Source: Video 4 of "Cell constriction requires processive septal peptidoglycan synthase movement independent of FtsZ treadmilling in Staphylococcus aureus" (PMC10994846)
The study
The authors image division proteins in living S. aureus, a roughly spherical bacterium, and test how the treadmilling of FtsZ filaments and the synthesis of septal peptidoglycan (cell wall) relate to division.

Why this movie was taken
It is used to measure septum constriction under different perturbations. All cells make EzrA–sGFP (shown in white on black), an early division protein that binds FtsZ directly and marks the division ring. Four panels, left to right: COL (parental strain, untreated); COL + PC190723 (FtsZ inhibitor, 5 µg/ml); ColPBP1TP (COL mutant lacking the transpeptidase activity of the septal peptidoglycan synthase PBP1); COL + DMPI (8 µg/ml, inhibitor of the lipid II flippase MurJ, blocks peptidoglycan synthesis). Drugs were added shortly before imaging and kept present. Cells lie on an agarose pad at 37 °C, with division planes in random orientations. Structured illumination microscopy, one image every 3 min, 0 to 75 min (clock printed). Scale bar 2 µm.

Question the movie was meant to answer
How do EzrA–sGFP rings change over time in each condition, and does the rate of constriction differ between them?

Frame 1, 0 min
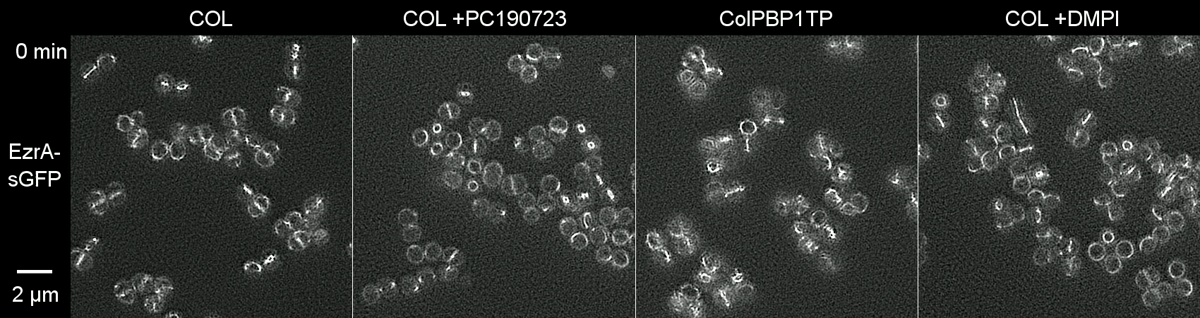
These *S. aureus* populations are dividing asynchronously, each cell caught at its own stage of building a septum. EzrA, a membrane-anchored protein that binds FtsZ, marks the division ring at midcell. FtsZ filaments treadmill around this ring, while septal synthases, including PBP1, build peptidoglycan inward from lipid II that MurJ flips across the membrane. As the septum closes, the EzrA ring should narrow with its leading edge. The experiment asks what that narrowing depends on: PC190723 acts on FtsZ dynamics, the PBP1 mutant lacks crosslinking by that enzyme, and DMPI cuts off the precursor supply.

In COL and both drug-treated panels, EzrA forms bars where the division plane is seen edge-on and circles where it is face-on. Some circles span the cell and others are small and bright, probably early and advanced constriction respectively, although faint cell-wide outlines may instead be EzrA in the peripheral membrane. The drugs have had little time to act, so these rings probably formed largely before inhibition. ColPBP1TP carries its defect permanently, and it already differs: a few smooth rings and bars persist, but many cells hold EzrA in arcs, uneven rings and patches, suggesting disturbed septum organisation, though defocus may contribute. Rates cannot be judged yet.

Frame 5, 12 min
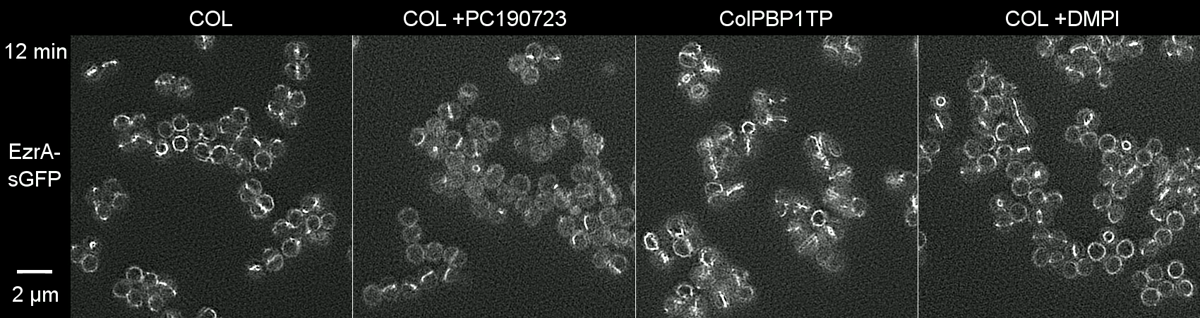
The treatments now separate. Under DMPI, constriction looks nearly stalled: several small, advanced EzrA rings stay in place and lose at most about a tenth of their diameter in 12 min, and large rings and edge-on bars also persist. With MurJ blocked, lipid II probably hardly reaches the septal synthases, so the ring stays assembled but barely moves inward.

Under PC190723, by contrast, septa that were already constricting carry on and close. The smallest rings tighten to dots by 3 min and are gone by 6; one goes from about 0.5 µm to 0.2 µm in 6 min, and another from 0.6 µm to a dot in 12. Bars thin and fade between two rounding halves, which fits closure seen edge-on. Wide rings and arcs behave differently, hardly narrowing, and few bright replacement rings appear. Normal FtsZ dynamics therefore seem dispensable for finishing a septum but not for starting one. Earlier work in *S. aureus* found the same split [PMC12272431].

COL keeps turning over, with some bars fading and bright face-on rings forming and starting to narrow. ColPBP1TP is slower but not arrested: one face-on ring narrows from about 0.8 to 0.63 µm, and some small rings close, after which straight edge-on bars appear at those sites, probably the next ring in a perpendicular plane. Reduced PBP1 crosslinking therefore does not prevent constriction.

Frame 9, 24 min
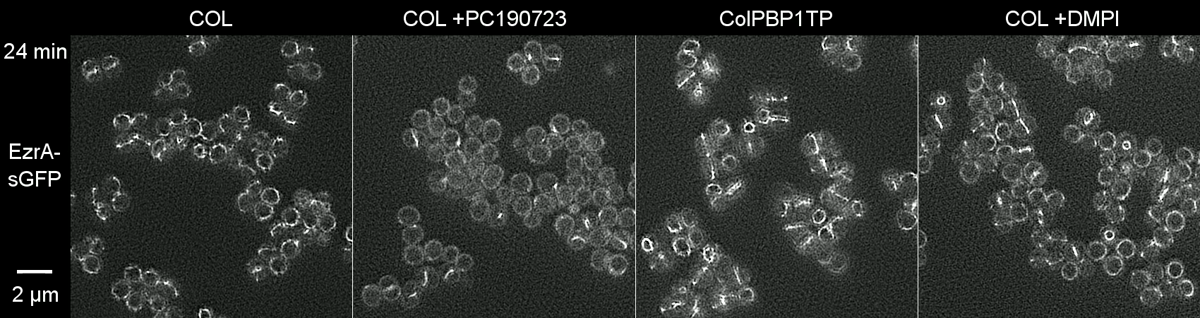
Untreated COL cells now show how fast an unhindered septum closes. Two neighbouring face-on rings go from about 0.7 to 0.3 µm in 6 min, and another from 0.8 to 0.4 µm in 9 min, so ring diameter falls by about 40–70 nm per min in these septa, before the rings lose their outline, as expected when the divisome disperses after closure. A full passage from a cell-wide ring takes longer, about a quarter of an hour in the ring that can be followed throughout. Patchy EzrA along neighbouring outlines may be assembling for the next division.

ColPBP1TP septa constrict more slowly: the clearest ring loses only about 0.1 µm in 12 min, roughly 10 nm per min. In one cell whose ring has just closed, a straight edge-on bar grows across the old site, so losing PBP1 crosslinking probably slows inward wall growth rather than ring assembly.

Under DMPI, the same small rings are still open and narrow by only a few nm per min, strengthening the case that constriction needs lipid II.

With PC190723, the last small constricting ring ends as a dot, and cells that had faded bars come apart as two round daughters, so these divisions finish. The wide rings do not: one turns into an arc and then a bar without closing, and a narrow, tilted loop shortens slowly. FtsZ inhibition thus separates committed septa from early ones.

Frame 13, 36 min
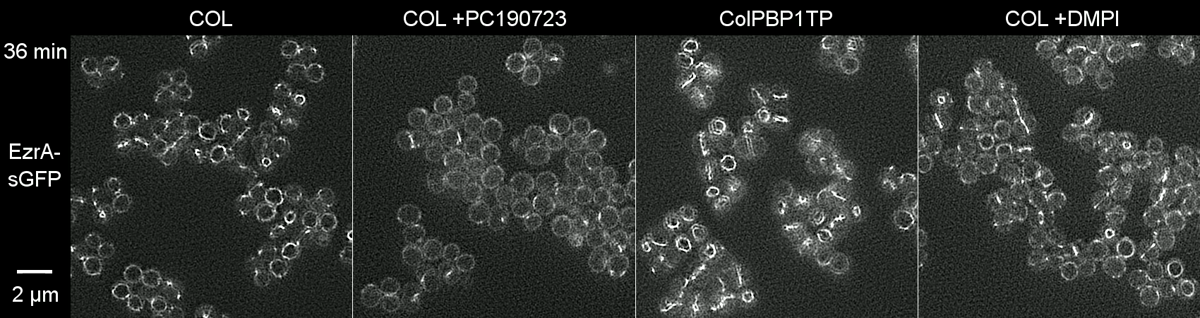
COL cells keep passing through division quickly: patchy EzrA seen earlier along cell outlines gives way in several cells to continuous, cell-wide rings, while other septa near closure, one tightening from about 0.8 to 0.4 µm in 12 min. This fits EzrA released from finished septa being reused at new division sites, although the label cannot show where each molecule came from.

In ColPBP1TP, new rings also form: one faint ring becomes bright and complete over 12 min but hardly narrows. Older rings tighten unevenly, one losing about 0.2 µm and another less than 0.1 µm, and some stay angular or broken. EzrA can therefore assemble at midcell, and probably the slow step is inward wall synthesis without PBP1 crosslinking.

Under DMPI, the three clearest small rings stay open but are now a quarter to a third narrower than at the start. Wall synthesis is probably strongly reduced rather than absent. A septum that began almost closed loses its central EzrA patch, and its two daughters roll apart, so it probably finished. Edge-on bars keep their length.

With PC190723, remaining arcs mostly fade, a bar persists in one cluster, and new rings fail to appear. The rounded cells meanwhile have widened by roughly a tenth to a third since the start, so they grow without dividing.

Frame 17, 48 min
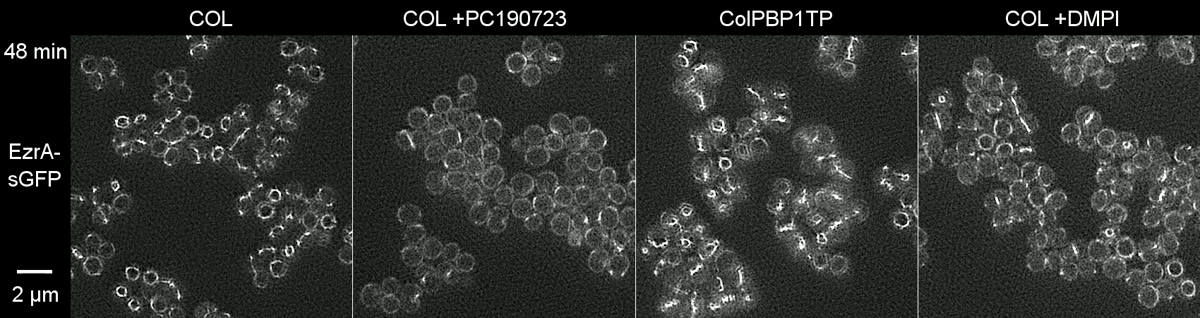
ColPBP1TP septa are closing, slowly and at different speeds. One face-on EzrA ring goes from about 0.55 µm to a small patch by 48 min, so this septum appears to close, while a larger smooth ring narrows only from about 0.77 to 0.6 µm. Inward wall growth without PBP1 crosslinking is therefore slowed and variable but continues, perhaps through other synthases. Rings often stay angular or lumpy as they shrink, and one brightens and then spreads into a weak, uneven loop, so EzrA organisation may also be unstable or the septum tilted.

Untreated COL rings move faster. In one cluster, cell-wide outlines sharpen into bright rings within about 6 min and then narrow together, the most advanced from about 0.86 to 0.5 µm by 48 min, as recent sisters might. That is close to 30 nm per min.

Under DMPI, the same small rings creep inward by only about 0.03–0.06 µm in this interval, some ten times slower than COL, still fitting a shortage of lipid II. With PC190723, cells keep EzrA around the periphery; a bar persists and gains a curved arm along the cell edge without closing, another fades, and there is no wave of new rings.

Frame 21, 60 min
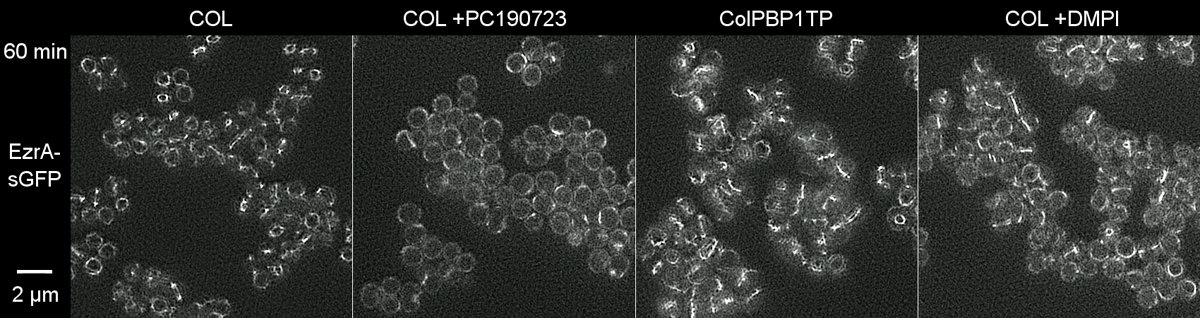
ColPBP1TP cells carry septa through to closure. One bright, slightly angular EzrA ring shrinks gradually to a tiny ring by 57 min and is only a patch at 60 min, and two others collapse into patches earlier. Each final loss could partly be defocus, since rings in this panel blur at 54 and 60 min, but the steady narrowing beforehand supports closure. One ring shrinks from about 0.8 to 0.5 µm in 12 min, almost as fast as COL, whereas two adjacent cells hold smooth, nearly cell-wide rings that have only begun to narrow. Without PBP1 crosslinking, division therefore starts and finishes, usually slowly, perhaps supported by other transpeptidases.

COL cells complete a round in the same interval: small rings in one cluster give way to patches along cell outlines, consistent with EzrA release after closure. In a separate four-cell group, faint outlines become bright, smaller rings.

DMPI-treated cells keep the same small rings open after an hour, now 35–50% narrower than at the start, and long bars persist, so constriction is severely slowed rather than fully stopped. PC190723-treated cells keep EzrA mainly peripheral, and the persistent bar weakens, with no general recovery of rings.

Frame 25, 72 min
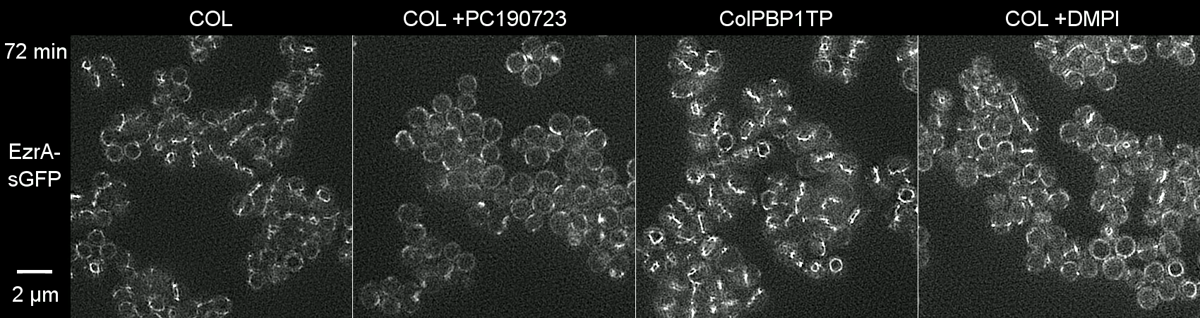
ColPBP1TP septa keep closing, at uneven speeds. Two neighbouring cells at a cluster edge, whose EzrA rings blurred at 60 min, are sharp again by 69 min: one ring has shrunk to about half its 57-min diameter by 72 min, and the other has lost about a fifth. A third, angular ring brightens as it tightens by about a sixth from 63 to 72 min, while another cell's faint outline becomes a continuous, nearly cell-wide ring that narrows little. Two older rings collapse by about 69 min, and short bars lie at their sites by 72 min. Inward wall growth without PBP1 crosslinking is thus slow on the whole but can speed up in some septa, probably through other transpeptidases.

DMPI-treated cells keep their small rings open, at roughly half their starting diameter. Smooth, cell-wide EzrA outlines are also clear, but most were already present earlier, one having faded and returned, probably with focus. They do not narrow, so wide rings or peripheral EzrA stay wide while advanced septa creep inward.

Untreated COL cells continue cycling, with small rings in one four-cell group giving way to peripheral EzrA within about 6–9 min. PC190723-treated cells still show peripheral EzrA and scattered bright patches where cells touch, without general ring recovery.

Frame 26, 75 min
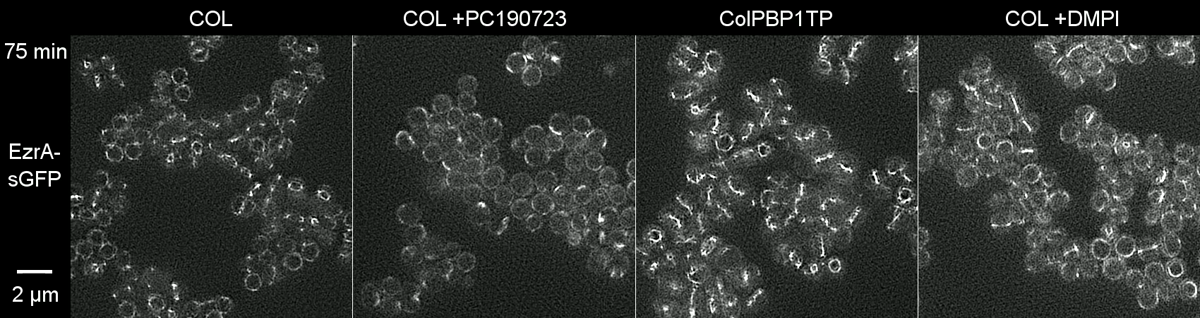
Under DMPI, slowed septa end the movie still assembled and still open. Two small EzrA rings, an intermediate one and edge-on bars change little over these last 3 min, although one small ring now looks open on one side and one bar fades. Since the start, three small rings have narrowed from about 0.45–0.57 to 0.25–0.3 µm, about 3–4 nm per min, while a wide ring narrowed by under a tenth and others did not narrow. Not all EzrA is fixed in place: one cell-wide outline breaks into arcs, another becomes more complete, and separate patches along a cell edge join into an arc, so some large, smooth outlines may be peripheral membrane EzrA rather than division rings.

The other populations change little in so short a step. ColPBP1TP cells keep bright, irregular rings and bars, COL cells show mostly patchy, mixed-stage EzrA, partly because crowded cells are leaving focus, and PC190723-treated cells remain mainly peripheral.

Overall, closure is fast in COL, about half as fast and variable without PBP1 transpeptidase activity, and some ten times slower in the trackable DMPI rings. Rings already constricting when PC190723 was added closed at about COL's pace, while wide ones did not. This suggests that septal wall synthesis limits constriction, while FtsZ dynamics are needed to start it.

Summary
*S. aureus* divides by building a wall septum inward from a midcell ring, where FtsZ and EzrA help organise the synthases that use lipid II flipped by MurJ. In untreated COL, EzrA rings shrank to small, intense rings and dispersed, typically 15–25 min after a cell-wide ring began to narrow. By 24–48 min EzrA had reassembled at new sites, and the clusters kept gaining cells.

With PC190723, small rings shrank to dots and closed within about 15 min, and their daughters came apart. Wide rings instead became arcs, bars or patches. EzrA then stayed mainly around the periphery of rounded, enlarging cells to 75 min, with no general recovery of rings.

ColPBP1TP cells kept assembling rings, often angular or broken, which narrowed gradually. Several closed between about 48 and 69 min, and small ones earlier.

With DMPI, small rings stayed open for 75 min but narrowed slowly to about half their diameter; wide rings and edge-on bars hardly changed. Septal wall synthesis, rather than ring presence alone, therefore probably drives closure.

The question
The movie answers it for constriction, with few rings per condition. Ring diameter fell by about 25–60 nm per min in COL (median 34, 16 rings; 12–72 min), about 6–27 in ColPBP1TP (median 15, 11 rings; 0–75 min) and 3–4 in three small DMPI rings (0–75 min).

Under PC190723 the outcome depends on stage. Rings already constricting closed at about 35–50 nm per min (four rings, 0–15 min), at least COL's pace, whereas cell-wide rings and arcs did not close (0–36 min) and new ones failed to appear. FtsZ dynamics thus seem needed to begin constriction, not to complete it, as earlier work also found [PMC12272431]. Random orientation, focus, one field per condition and 3-min sampling limit precision; the slow DMPI narrowing also needs more rings.

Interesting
First, small EzrA rings stay assembled for 75 min under DMPI while creeping inward. The divisome may have no rapid timeout when wall synthesis is starved, and some lipid II may still reach it. I am fairly sure of the persistence and slow narrowing, but not whether residual wall synthesis causes it. A DMPI dose series with a fluorescent D-amino acid pulse, and washing the drug out, would test this.

Second, ColPBP1TP rings are often angular or lumpy and narrow at different speeds, even in neighbouring cells. Elsewhere, loss of PBP1 transpeptidase activity in a methicillin-sensitive strain gave thick, aberrant septa, with PBP2 supplying transpeptidation [PMC9426605]. Inward growth may become uneven when PBP2, or COL's PBP2A, must compensate. I am confident of the irregularity but unsure of its cause. Pulses of fluorescent D-amino acids alongside EzrA, with PBP2 or PBP2A depleted, would test it.

Third, PC190723 splits septa by stage: small rings close, while wide rings slip into arcs and bars, some lasting tens of minutes. A septum may become independent of FtsZ dynamics once inward synthesis is under way. I am fairly confident of the two fates but not of the switch point. Adding drug while imaging EzrA with a wall dye, and sorting cells by starting diameter, would locate it.

